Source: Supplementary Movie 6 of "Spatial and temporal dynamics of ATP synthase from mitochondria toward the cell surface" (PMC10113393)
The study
ATP synthase, normally a mitochondrial inner-membrane enzyme, has also been reported on the surface of some cancer cells. The authors use proteomics, gene-expression analysis and live imaging to study where the enzyme is found in the cell and how it is transported.

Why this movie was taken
It is a further example of three-colour live confocal imaging of cultured cells, probably A549 lung cancer cells (the line is not stated for this movie), with no drug or knockdown mentioned. Cells were transiently transfected with ATP5B-paGFP, the ATP synthase beta subunit fused to a GFP switched on by 405 nm light (green). MitoTracker Red labels mitochondria (red, looking pink to magenta here) and CellMask Deep Red labels the plasma membrane (shown in blue). Overlapping colours look pale or white. Single merged panel, no printed clock or scale bar. The methods give one image every 0.4 s for 15 min for such recordings; whether the file covers all of this, and its playback speed, are not stated.

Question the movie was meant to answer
How do the ATP5B-paGFP and mitochondrial signals behave over time, relative to each other and to the plasma membrane?

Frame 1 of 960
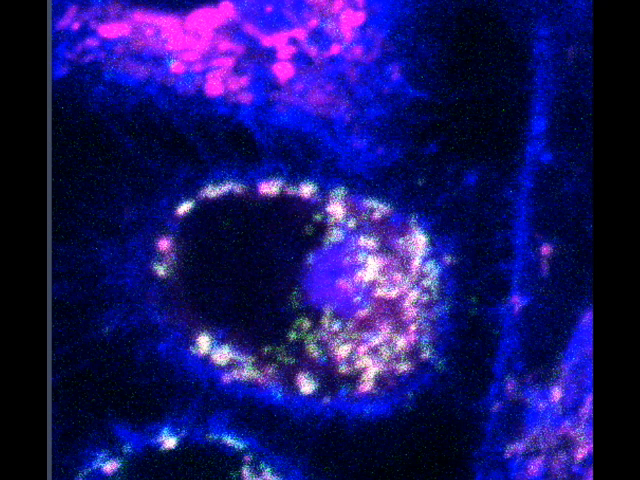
These cultured human cells, probably A549, make ATP at the mitochondrial inner membrane, where ATP synthase uses the proton gradient built by respiration. Its beta subunit, ATP5B, carries catalytic sites; it is nuclear-encoded, made in the cytosol and normally imported into mitochondria. Mitochondria travel along microtubules and also fuse and divide. The movie asks whether tagged ATP5B stays with them as they move, and whether either signal approaches or reaches the plasma membrane.

At the start, the central cell holds most of its ATP5B-paGFP in mitochondria, since the pale puncta combine it with MitoTracker. These mitochondria are short and rounded rather than networked. They crowd the cytoplasm on one side of the dark, unlabelled nucleus and form a single row around the rest of it. A few puncta beside the nucleus show mainly ATP5B-paGFP; they could be mitochondria that took up little MitoTracker, or fusion protein outside mitochondria. CellMask marks the cell margins, but also a patch inside the mitochondrial cluster, probably endocytosed dye, so CellMask overlap alone does not prove a surface location. The cell above has large, intensely MitoTracker-positive bodies with almost no paGFP, so it was probably untransfected or not photoactivated, and serves as a useful internal comparison.

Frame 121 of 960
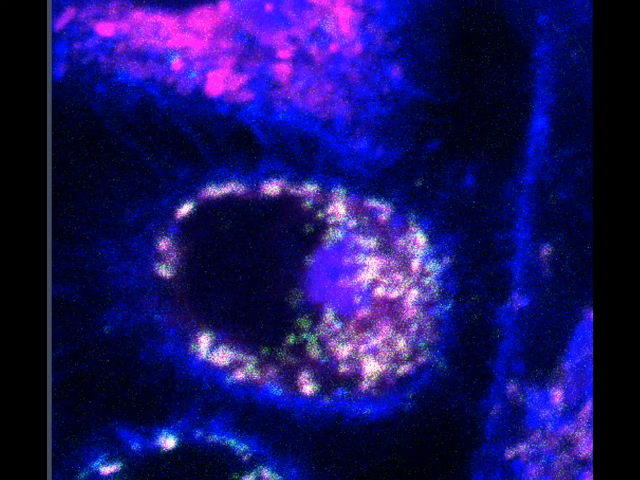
Most of the central cell's mitochondria hold their positions and keep their ATP5B, shifting and changing shape only locally, as if crowded or tethered to the cytoskeleton. The row beside the nucleus stays in order, and nothing makes a long run toward the cell edge.

The balance of the two labels does shift. Over the whole cell ATP5B-paGFP falls by about 14%, most of it in the first thirty frames, while MitoTracker falls by only about 2%. Most mitochondria therefore become slightly MitoTracker-richer, as early paGFP bleaching would make them without moving any protein. One mitochondrion at the nuclear end opposite the cluster does the reverse: it loses about a fifth of its MitoTracker while its ATP5B stays nearly level. Its steady neighbours argue against general bleaching or focus drift, so a fall in its membrane potential is possible. Above the nucleus a MitoTracker-rich end blends into its paler neighbour, but I see no clear merger. In the cell above, several bright bodies dim where they lie, leaving a more diffuse MitoTracker signal.

The ATP5B-dominated puncta beside the nucleus persist without gaining MitoTracker, so they are not a passing flicker. ATP5B also overlaps CellMask at the cluster's outer edge, but it did so from the start. This shows proximity to membrane, not delivery to the surface.

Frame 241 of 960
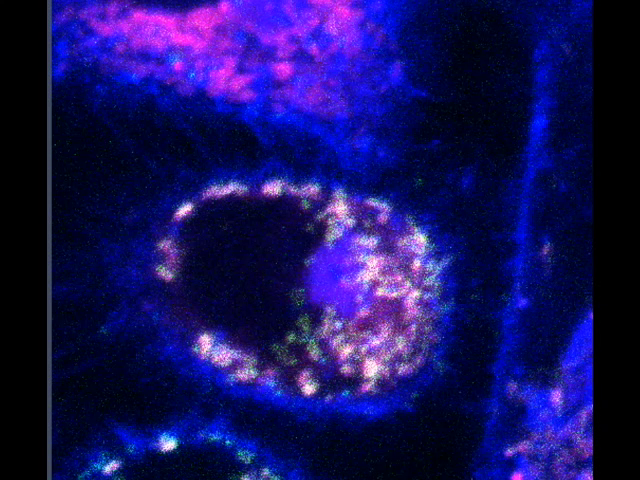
The central cell still retains ATP5B in mitochondria that remain close to their original places. Inside the crowded cluster they jostle and reshape over short distances, while the row around the nucleus keeps its order, which fits tethering or crowding better than sustained motor-driven transport. Mitochondria in that row look slightly richer in MitoTracker because their ATP5B-paGFP keeps fading while MitoTracker holds, again probably bleaching. The one at the nuclear end opposite the cluster goes on losing MitoTracker, by more than a quarter, so its paling is lasting and fits a falling membrane potential or slow tilting out of the section.

The ATP5B-dominated puncta beside the nucleus loosen slightly but remain MitoTracker-poor. Near the cell's lower margin, just inside the CellMask border, a diffuse ATP5B patch draws together into a compact spot with some CellMask and little MitoTracker. A vesicle forming or an organelle entering the section would look alike, and the spot does not cross the border. At the cluster's outer edge ATP5B does not advance.

In the cell above, the large MitoTracker bodies give way in place to a finer, more diffuse pattern, and MitoTracker falls about 12% against 3% in the central cell. Since the central cell stays in focus, a field-wide focus shift is unlikely; depolarisation with dye release, bleaching of the brightest organelles or movement of that cell remain possible.

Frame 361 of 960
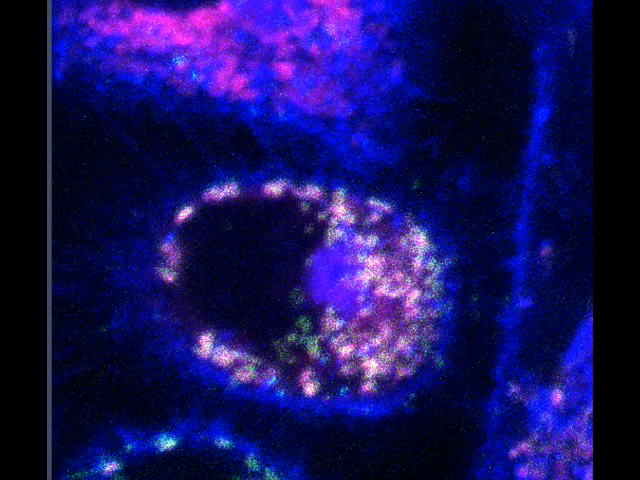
The central cell keeps ATP5B in its mitochondria, and the organelles still make only local adjustments. Above the nucleus, an elongated mitochondrial profile shortens and the gap to its neighbour widens, while both remain positive for ATP5B and MitoTracker. Contraction or tilting out of the optical section would suffice; no division is clearly resolved. The MitoTracker-poor ATP5B puncta beside the nucleus also persist, with no transfer toward the cell edge.

In the transfected cell below, the brightest ATP5B-positive mitochondrion loses about 40% of its MitoTracker while its ATP5B falls by only about 4%. Leaving the optical section would dim both labels, so dye release after a drop in membrane potential is the better reading, although selective bleaching of a heavily stained organelle is not excluded. In other human cells, laser light on mitochondria loaded with MitoTracker Red CMXRos can itself trigger loss of potential (PMC6009383), so the imaging may contribute. The ATP5B and CellMask overlap there lies against the nucleus, so it probably involves internalised dye or membrane above or below, and cannot indicate surface delivery. At the central cluster's outer edge, ATP5B again fluctuates without net outward movement.

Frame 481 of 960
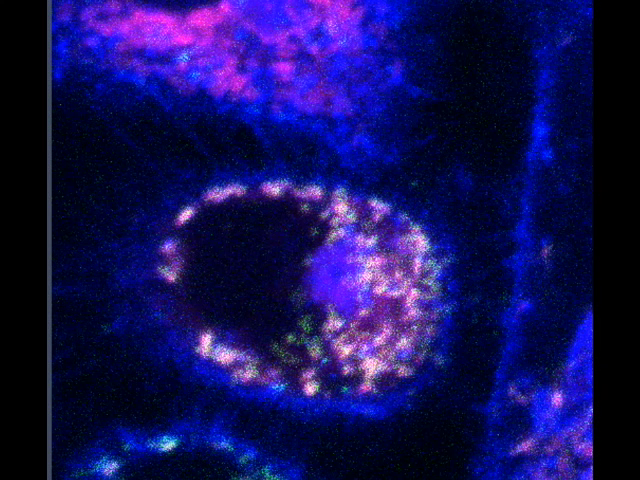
The central cell's mitochondria keep reshaping on the spot, with no net movement of ATP5B outward. The profile above the nucleus that had shortened now lengthens again along the nuclear margin, which favours reversible bending or tilting over division. Mitochondria in this row look slightly richer in MitoTracker relative to ATP5B, while the MitoTracker-poor ATP5B puncta beside the nucleus dim and spread apart. Bleaching of paGFP or drift out of the optical section could account for both, so this need not be export or degradation.

In the cell below, the mitochondrion that had lost MitoTracker now holds its new, lower level, as if it had settled in a less polarised state; steady bleaching would have gone on lowering it. A second one nearby dims in MitoTracker and ATP5B together, so movement out of the section explains it better than depolarisation.

The CellMask-labelled border beyond the mitochondrial cluster forms small, shifting bulges, probably membrane ruffling, without detectable ATP5B accumulation. If this is the true cell boundary, the cluster's outer edge, which I treated as near-surface, may lie well inside the cell.

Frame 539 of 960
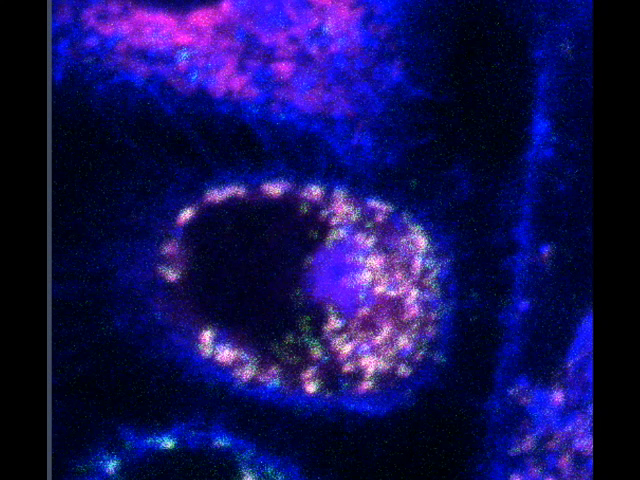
The central cell keeps ATP5B and MitoTracker together in mitochondria that stay in place, again with only local reshaping. Below the nucleus, the nearly continuous row becomes slightly more beaded, and above it one mitochondrion rounds up, widening a small gap. Constriction or shortening could do this, as could tilting out of the optical section. No pair of daughters visibly moves apart, so division is not established.

The MitoTracker-poor ATP5B puncta beside the nucleus persist in much the same arrangement, which argues against rapid export or import. Near the cell's lower margin, the small spot carrying ATP5B and CellMask but little MitoTracker stays put and bright, then drops by about 40% in the last image. The puncta and the row below the nucleus dim slightly at the same moment, so the lower part of the cell is probably starting to leave the section. The spot is a candidate for ATP5B outside polarised mitochondria, perhaps on an endocytic vesicle, but autofluorescence or chance overlap with internalised dye is just as possible, and it makes no visible delivery to the surface.

In the neighbour on the right, mitochondria resolve into more separate puncta as its CellMask-labelled area changes shape, probably through cell movement or focus drift.

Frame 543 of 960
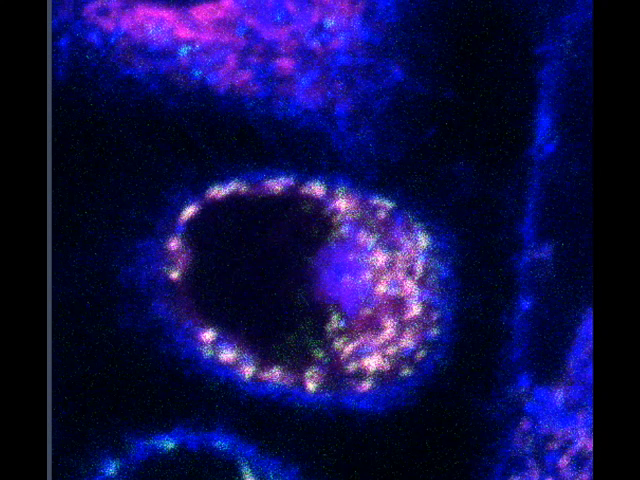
The cells probably have not remodelled here; the optical section has jumped to a slightly different depth. Within four frames, mitochondria in the upper and right-hand cells, the CellMask borders and the central cell's nuclear outline all change together, too fast and too widely for transport or fusion.

This neighbouring plane is still informative. ATP5B and MitoTracker stay together in almost the same row around the nucleus, so these mitochondria probably form part of a shell extending in depth. Above the nucleus, faint MitoTracker signal now spans a gap between two ATP5B-rich mitochondria, which suggests a thin connection or an intervening mitochondrion, and weakens the case for division there.

The MitoTracker-poor ATP5B puncta beside the nucleus fade sharply, so they probably lie over or under its edge; their earlier dimming may also have been focus drift. CellMask rims the row more distinctly, but ATP5B stays mainly on its inner side, with no visible delivery to the surface.

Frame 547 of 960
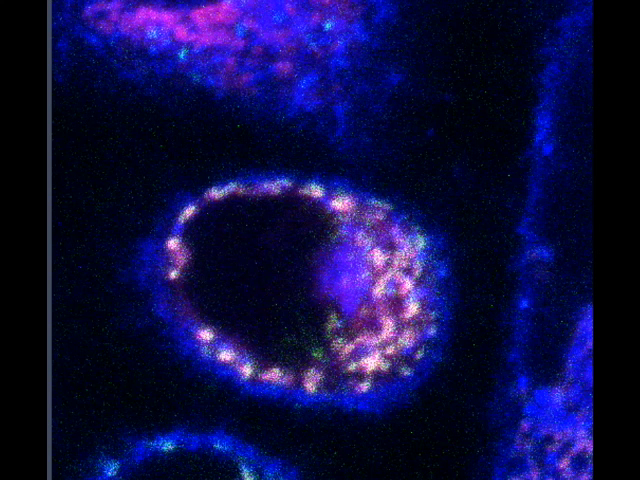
The optical section probably keeps drifting slightly, while the central cell's mitochondria hold the same arrangement. Signal at the cluster's outer margin softens as several deeper mitochondria sharpen, some now outlining a small ring around a darker centre. This is more likely neighbours packed around a vesicle or gap than a newly formed annular mitochondrion.

Above the nucleus, the MitoTracker bridge persists and looks a little more continuous, with ATP5B concentrated at either end. That favours a thin mitochondrial connection or intervening mitochondrion over completed division, though blur between close neighbours could mimic it.

CellMask lies in some gaps between mitochondria as well as outside the row, so part of this signal is probably internalised dye. The upper cell, probably untransfected, also carries a few small spots where CellMask overlaps paGFP-channel signal. These could be autofluorescent endolysosomes or weak ATP5B expression, so similar spots elsewhere are poor evidence for surface-bound ATP5B. I see no outward transfer.

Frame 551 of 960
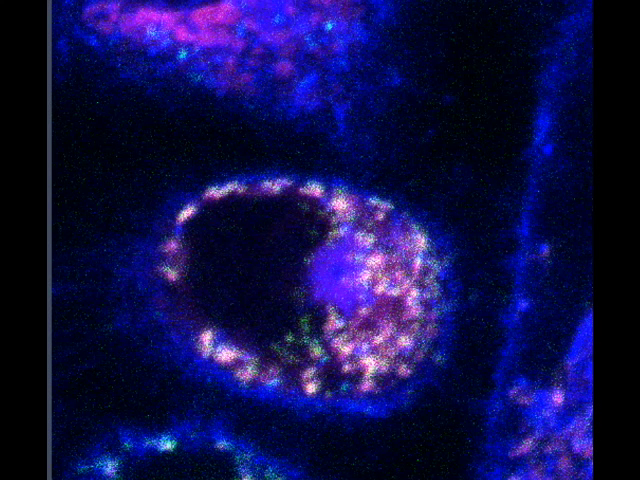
The optical section has probably swung back toward its earlier depth while this image was being scanned, because only the scene from the nucleus downward is restored. The cell above and the row above the nucleus keep the appearance of the other plane, including the faint MitoTracker bridge. The MitoTracker-poor ATP5B puncta return beside the nucleus, along its lower margin, from one image to the next. That is very fast for new synthesis or import, and supports the view that they persisted just out of plane. Their low MitoTracker still leaves weakly polarised mitochondria and ATP5B outside mitochondria both possible.

The ring in the mitochondrial cluster has broken up into separate puncta, which fits chance packing of neighbours better than an annular mitochondrion. The perinuclear CellMask patch looks broader and sharper against the nucleus, probably an internal pool of endocytosed dye cut through more fully. Near the lower margin, the small spot carrying ATP5B and CellMask but little MitoTracker shows again at its former position and brightness, so it too had only left the plane, and it has not reached the outer CellMask rim. ATP5B at the cluster's outer edge looks more diffuse, but mitochondria simultaneously shift in neighbouring cells, so this is not evidence of export.

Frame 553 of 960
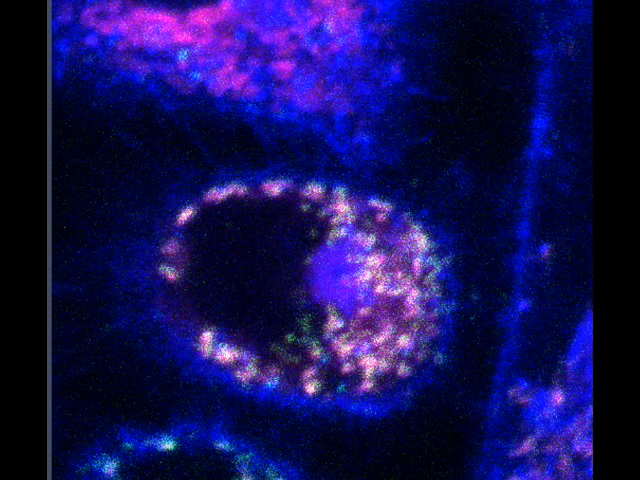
The central cell's mitochondria have not reorganised; the optical section now seems to have finished returning to its earlier depth. Only the upper part of the scene changes, almost at once, while mitochondria below the nucleus and in the cluster keep nearly the same pattern.

Above the nucleus, ATP5B and MitoTracker again coincide in separate, rounded mitochondria, and the faint MitoTracker bridge largely disappears. Such an abrupt loss fits a connection or neighbour lying out of plane better than fission. A few ATP5B-rich, MitoTracker-poor puncta also reappear at the upper nuclear margin beside the cluster, where they lay before the jump, so this population extends beyond the lower margin and had only been out of plane.

In the upper cell, more mitochondria and CellMask-labelled membrane enter the section, which is not growth. ATP5B in the central cell shows no outward transfer.

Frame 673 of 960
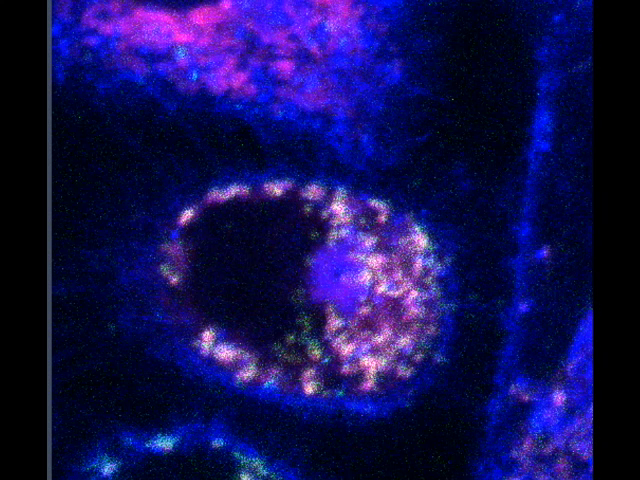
The central cell's mitochondria stay close to where they were and keep their ATP5B. With the optical section now steady, that stability is more convincing than before. The rows around the nucleus keep their order, and individual mitochondria only bend or close small gaps. At the nuclear end opposite the cluster, two profiles now look like one curved body, but bending into the plane could produce this as easily as fusion.

The MitoTracker-poor ATP5B puncta beside the nucleus also persist, without gaining MitoTracker or moving outward, so they form a lasting population rather than cargo in rapid transit. At the cluster's outer edge, ATP5B flickers in a ragged fringe with no net advance. Faint specks beyond it come and go and form no track.

Just beyond the border to the right, a CellMask spot draws slightly away from a MitoTracker spot toward the border but stays adjacent, probably an endosome beside a mitochondrion or dye-bearing vesicle. Only the MitoTracker spot, which keeps its place, carries a faint paGFP-channel signal, so this is not evidence for ATP5B delivery to the surface.

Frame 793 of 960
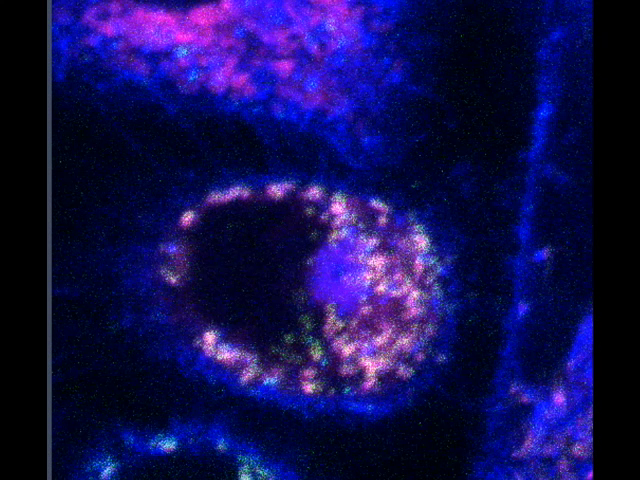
The central cell keeps its mitochondria nearly in place and their ATP5B with them, with only small bends and shifts. A hook-shaped profile at the cluster's upper edge holds its form throughout, so it may be a single curved mitochondrion, although two touching neighbours could look the same.

Many mitochondria around the nucleus now look slightly richer in MitoTracker relative to ATP5B. A modest shift shared by mitochondria that barely move is probably paGFP bleaching, rather than ATP5B leaving them. The MitoTracker-poor ATP5B puncta beside the nucleus remain in much the same arrangement, still without joining the MitoTracker-rich pool.

The most mobile ATP5B-positive object is the small MitoTracker-poor spot at the lower margin. It slides along the inside of the CellMask border by about one and a half of its own diameters, turns inward and comes part of the way back, as a vesicle on the cytoskeleton or one loosely confined there might. At the nuclear end opposite the cluster, a CellMask spot shifts and comes to overlap the upper part of the curved mitochondrial profile, probably an endosome moving alongside it. The cluster's ragged ATP5B fringe still flickers without advancing, and I see no delivery to the outer CellMask border.

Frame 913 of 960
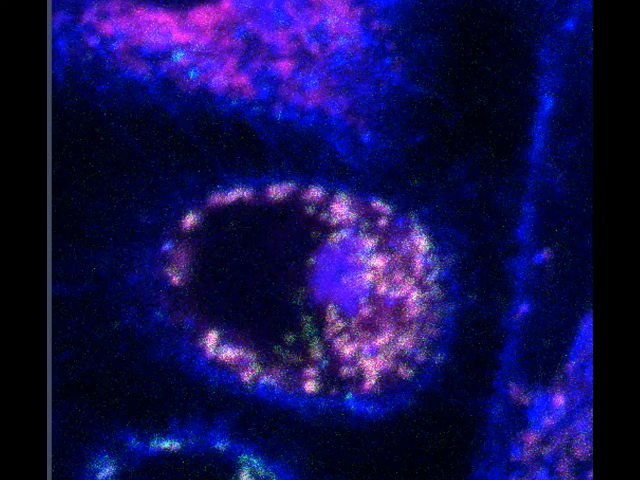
The central cell still keeps most of its ATP5B in mitochondria that stay nearly in place: the perinuclear rows hold their order, and the cluster only jostles internally. At the nuclear end opposite the cluster, the curved profile now separates into a compact lower mitochondrion, a diffuse MitoTracker-rich, ATP5B-poor patch and a CellMask spot on the outer side. It was therefore probably several neighbours overlapping, which weakens my earlier suggestion of one curved body, though tilting could also split its image.

The MitoTracker-poor ATP5B puncta beside the nucleus persist but look dimmer, consistent with paGFP bleaching or slight focus drift.

Below the cluster, the small ATP5B and CellMask spot with little MitoTracker moves outward by nearly its own diameter and comes to rest against the inner side of the CellMask band, becoming slightly brighter as it goes. Nearby mitochondria do not make the same shift, so this is movement of the spot and not of the cell. It can be followed back along the margin to the earlier compact spot, but not to a mitochondrion it left. A transported vesicle would behave like this, as would an endosome wandering near the surface. It has not visibly entered the band, and the ragged outer fringe gains no ground.

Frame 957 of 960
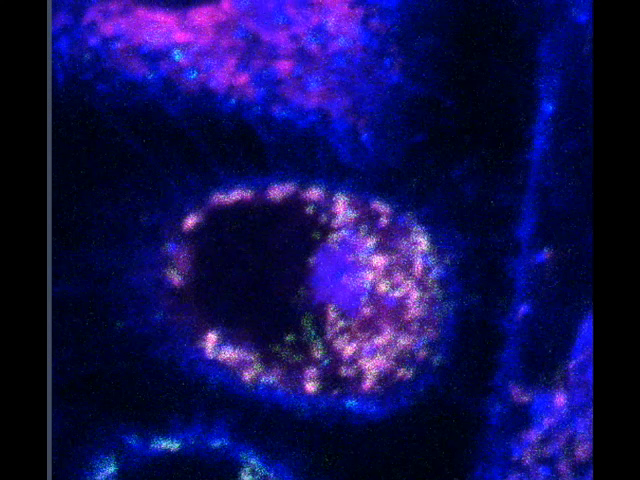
The central cell ends the recording with its ATP5B still mostly in mitochondria that have kept their order. Mitochondria inside the cluster rearrange slightly into short curved chains, as crowded neighbours would without any resolved fusion or division. The MitoTracker-poor ATP5B puncta beside the nucleus remain distinct to the end.

Below the cluster, the small ATP5B and CellMask spot moves outward again, by about its own diameter, from the inner side of the CellMask band to near its brightest line, and briefly stretches on the way. Neighbouring mitochondria stay put, so this is the closest approach of an ATP5B-positive object to the border in the movie. Its relative gain in CellMask comes from entering the band and from an abrupt rise of about 5% in CellMask signal over the whole field, so it does not by itself show fusion. The spot stops short of the band's outer edge. Docking of a vesicle would look like this, but so would an endosome passing above or below the membrane.

Over the whole movie, mitochondria and ATP5B largely stay together, and no mitochondrion makes a resolved journey to the plasma membrane. That does not exclude surface ATP synthase that is sparse, already in place or delivered outside this optical section.

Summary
ATP synthase normally works in the inner mitochondrial membrane, so tagged ATP5B should travel with mitochondria unless a separate pool exists. From frame 1 to 957, the central cell keeps most ATP5B in MitoTracker-positive, mostly short mitochondria, in rows around the nucleus and a crowded cluster beside it. They bend, jostle and open or close gaps, with no clear fusion, division or long run. The nucleus and the mitochondria at its far end creep toward the cluster by roughly a tenth of the nuclear length, while the cluster barely moves.

ATP5B puncta poor in MitoTracker persist beside the nucleus. One small ATP5B and CellMask spot at the lower margin condenses near frame 150, wanders, then moves outward by about two diameters from 777 to 957, into the CellMask band. In the cell below, one mitochondrion loses almost half its MitoTracker between about 200 and 361 while keeping its ATP5B. From the end of 539 until 553 the optical section jumps and returns; the sudden changes then are not biological. The file repeats images: only about 280 are distinct, so at one per 0.4 s it would cover under two minutes, not 15; the true interval is unknown.

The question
The movie answers partly. ATP5B and MitoTracker stay together in most of the central cell's mitochondria (frames 1, 361, 673, 957), and the slow rise in MitoTracker relative to ATP5B fits paGFP bleaching. No mitochondrion is seen to reach the plasma membrane. The marginal spot does approach it: it enters the CellMask band (913–957) but stops short of the outer edge, and it carries little MitoTracker. In the paper's Movie 5, by contrast, the marked spot nearing the border carries both labels. The same group reports DRP1- and KIF5B-dependent transport of ATP synthase from mitochondria to the surface along microtubules (PMC10272197). This movie is compatible with that but does not show it: the spot's source is not seen, and the upper cell, probably untransfected, has similar CellMask spots in the paGFP channel. The movie therefore supports mitochondrial retention of most ATP5B in this section, with one ambiguous approach to the membrane.

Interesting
1. The marginal spot moves into the CellMask band while neighbouring mitochondria stay put. I am confident of the motion, not of the cargo: it did not fade between 241 and 913 while the cell's paGFP fell by about a quarter, which raises the possibility of autofluorescence or an endolysosome. Compare cells without paGFP and without photoactivation, add LAMP1 and RAB11 markers, and use surface-only ATP5B antibody or TIRF.

2. In the cell below, MitoTracker falls in a mitochondrion whose ATP5B hardly changes (241 versus 361), and the upper cell also loses more MitoTracker than the central one. Focus cannot explain the first case; depolarisation, perhaps light-induced (PMC6009383), is likely but unproven. Recovery of both labels in another mitochondrion of that cell suggests that some changes are movement through the section. Use TMRM with z-stacks, reduced light and an FCCP control.

3. ATP5B puncta beside the nucleus stay MitoTracker-poor (1, 361, 673, 957), and return unchanged after the jump in depth. They could be depolarised mitochondria, unimported or overexpressed protein, or autofluorescence. I am fairly sure they persist, unsure what they are. Stain TOM20, a matrix protein and endogenous ATP5B.

